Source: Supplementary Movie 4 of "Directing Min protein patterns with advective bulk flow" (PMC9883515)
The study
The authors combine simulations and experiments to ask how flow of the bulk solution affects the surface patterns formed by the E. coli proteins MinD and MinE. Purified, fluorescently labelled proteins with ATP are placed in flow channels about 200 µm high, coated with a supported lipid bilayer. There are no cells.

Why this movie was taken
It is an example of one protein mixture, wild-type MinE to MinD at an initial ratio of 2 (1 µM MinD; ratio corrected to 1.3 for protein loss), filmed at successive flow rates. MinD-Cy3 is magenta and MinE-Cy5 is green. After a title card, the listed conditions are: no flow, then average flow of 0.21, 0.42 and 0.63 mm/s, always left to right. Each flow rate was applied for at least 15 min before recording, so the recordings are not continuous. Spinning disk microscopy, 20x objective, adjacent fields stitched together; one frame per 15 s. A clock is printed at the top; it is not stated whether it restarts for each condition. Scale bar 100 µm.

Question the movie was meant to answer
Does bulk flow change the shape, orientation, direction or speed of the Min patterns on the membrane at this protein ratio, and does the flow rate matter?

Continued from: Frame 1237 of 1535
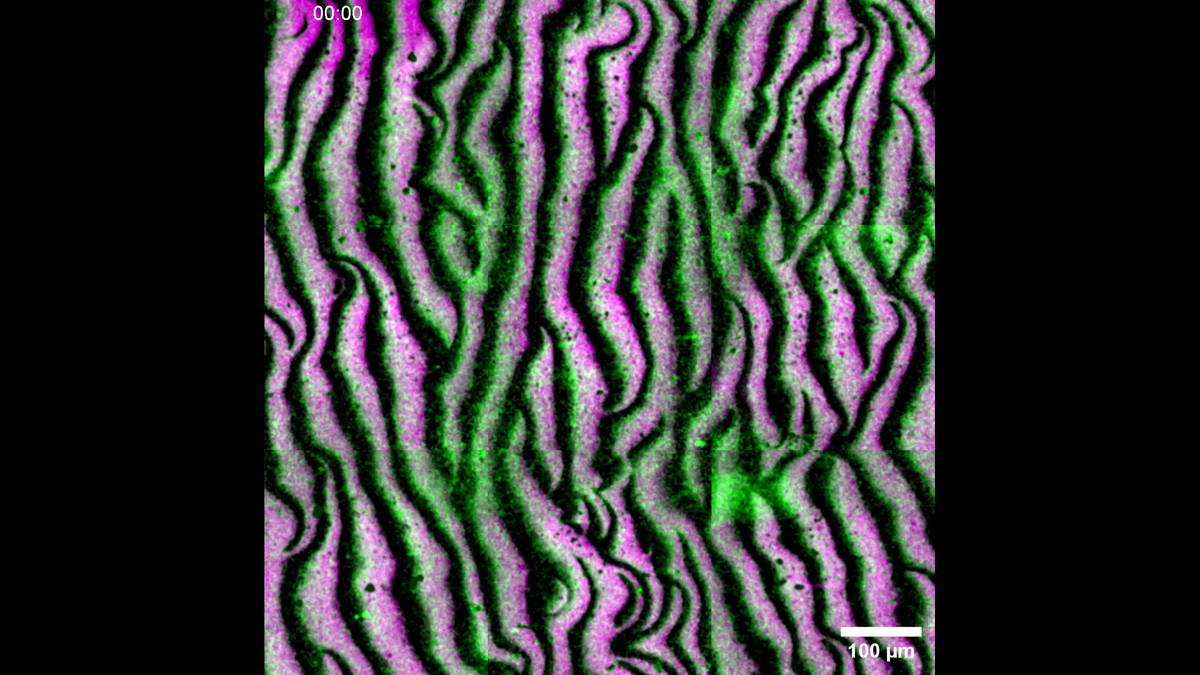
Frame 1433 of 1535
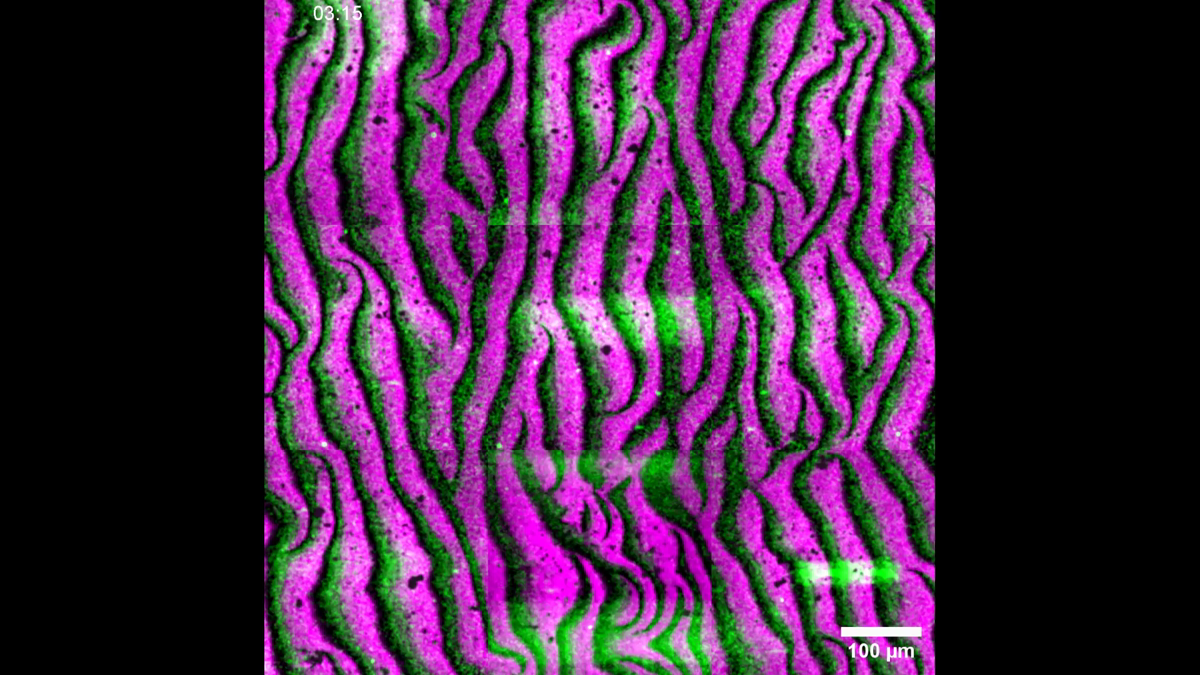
The Min waves now advance very slowly. In about 3 min the membrane goes through a little more than half a cycle of about 330 s, where the 0.42 mm/s waves needed about 240 s and the 0.21 mm/s waves about 100 s. MinD first gains a MinE-poor margin on each band's downstream side, then extends it across the formerly empty strip, while MinD thins from the older, MinE-rich part behind. This confirms downstream travel, almost everywhere in the field, at about 0.15 µm/s. Front and rear do not step together: fronts run ahead in the first minute and rears catch up later, but over the whole interval both move nearly 30 µm.

Forks and wedge-shaped band ends stay within about 5 µm, yet several wedges change from MinD-rich to MinE-rich, so the waves seem to pass through fixed defects in their order. Small dark spots support real relocation: some disappear as bands leave, and others appear at fixed sites once MinD arrives, as membrane defects would.

MinE now lags MinD by about a minute, so slow MinE build-up probably sets the long cycle. Perhaps faster flow carries away released protein that would otherwise rebind nearby; protein loss or ageing could also contribute. MinE's overall rise and fall, and its bright blocks that jump between tiles, are probably imaging effects.

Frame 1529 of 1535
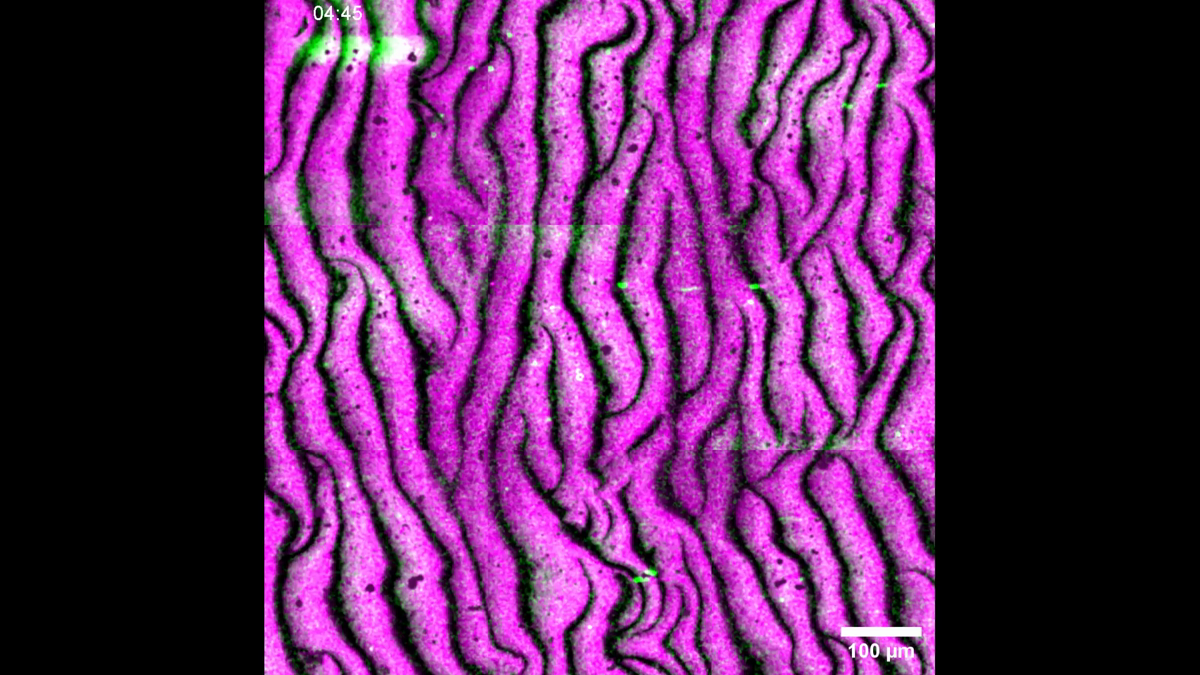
MinD is filling in the membrane between bands faster than it is being cleared. Over these 90 s the downstream edges of bands creep forward by about 10 µm on average, near 0.12 µm/s, into the MinE-dominated zones, while the rear of the next band ahead moves only about 4 µm. The bands therefore widen, from covering about half of the membrane to about two-thirds, and the gaps shrink to thin, depleted lines. MinD brightness also rises overall, which may exaggerate the widening. MinD is probably rebinding where earlier protein was stripped off, and MinE's rear zone fades once little MinD remains there to hold it. MinE brightness flickers too much between frames to measure its loss, but the narrowing is clear from MinD.

Forks, wedges and the disordered seam keep their places, so the order of the pattern outlasts the protein turnover. Front and rear again move unevenly, so the band as a whole is not simply translating at a steady speed.

Overall, these recordings support flow biasing waves downstream and aligning bands across the channel, with alignment nearly complete by 0.42 mm/s and cycling slowing further at 0.63 mm/s. Because flow always rose with sample age, protein loss could contribute to the slowing.

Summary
MinD-ATP binds the bilayer and recruits more MinD and MinE; MinE then triggers hydrolysis, releasing MinD to reload ATP before rebinding. Each recording runs 00:00–04:45 on a restarted clock. Without flow, this cycle took about 80 s and maintained waves about 36–40 µm apart, moving near 0.45 µm/s with MinE at the trailing edge. They ran in all directions around spirals and nested arches that stayed in place. At 0.21 mm/s most waves ran downstream, about 54 µm apart, near 0.55 µm/s with a cycle of about 100 s. Fragments joined into longer bands crossing the flow axis, so the pattern was still adapting. At 0.42 mm/s almost all waves ran downstream in long bands with few free ends; spacing was unchanged, but the cycle lengthened to about 240 s and speed fell to 0.23 µm/s. At 0.63 mm/s order was similar, the cycle took about 330 s and speed fell to 0.15 µm/s. By 04:45 MinD had narrowed the gaps to thin depleted lines, while forks and the disordered seam stayed in place.

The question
The movie largely answers it for this mixture. Flow changes direction and orientation: about a third of the membrane carried downstream waves without flow, as expected by chance (frames 137–425), about 85% at 0.21 mm/s (505–793), and 97–99% at 0.42 and 0.63 mm/s (871–1529), with bands lying across the flow. Shape changes from spirals and fragments to long bands; free ends and cores fall from about 680 per mm² to 340, then about 95 at both higher rates. The rate matters: alignment is nearly complete by 0.42 mm/s, whereas speed rises slightly at 0.21 mm/s and then falls as the cycle lengthens. Direction depends on the mixture: in the companion movie at a ratio of 10, most waves ran upstream and turned round when flow was reversed, and the cycle stayed near 50 s. Flow rose in sequence, so ageing or protein loss could still contribute to the slowing here; no return to zero flow is shown.

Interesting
1. MinE's delay behind MinD grew from about 6–7 s at zero and low flow to about half a minute at 0.42 mm/s and a minute at 0.63 mm/s, as the cycle slowed. Perhaps MinE is depleted, or too diluted near the membrane, to clear MinD promptly. The slowing is fairly certain, the cause is not. Randomise the flow order, return to zero flow, add fresh MinE and measure bound and dissolved protein.

2. At 0.42 and 0.63 mm/s forks and wedges stayed within about 5–6 µm while waves passed through them, and the broad course of bands was partly retained between the two recordings. Waves may pass through stable defects in their order, or bilayer flaws may guide them. I am confident that they stay fixed within a recording, but not about the cause. Map forks against labelled lipid, then abolish and regrow the pattern: pinned forks should return to the same sites.

3. Without flow the cores hardly moved, but at 0.21 mm/s many shifted or vanished while one clear spiral held its place as outer waves ran downstream. Tight curvature may let local rebinding outcompete the flow bias at some cores. Confidence in that cause is low. Track many cores through small, reversible flow steps to find the rate at which they drift or vanish.

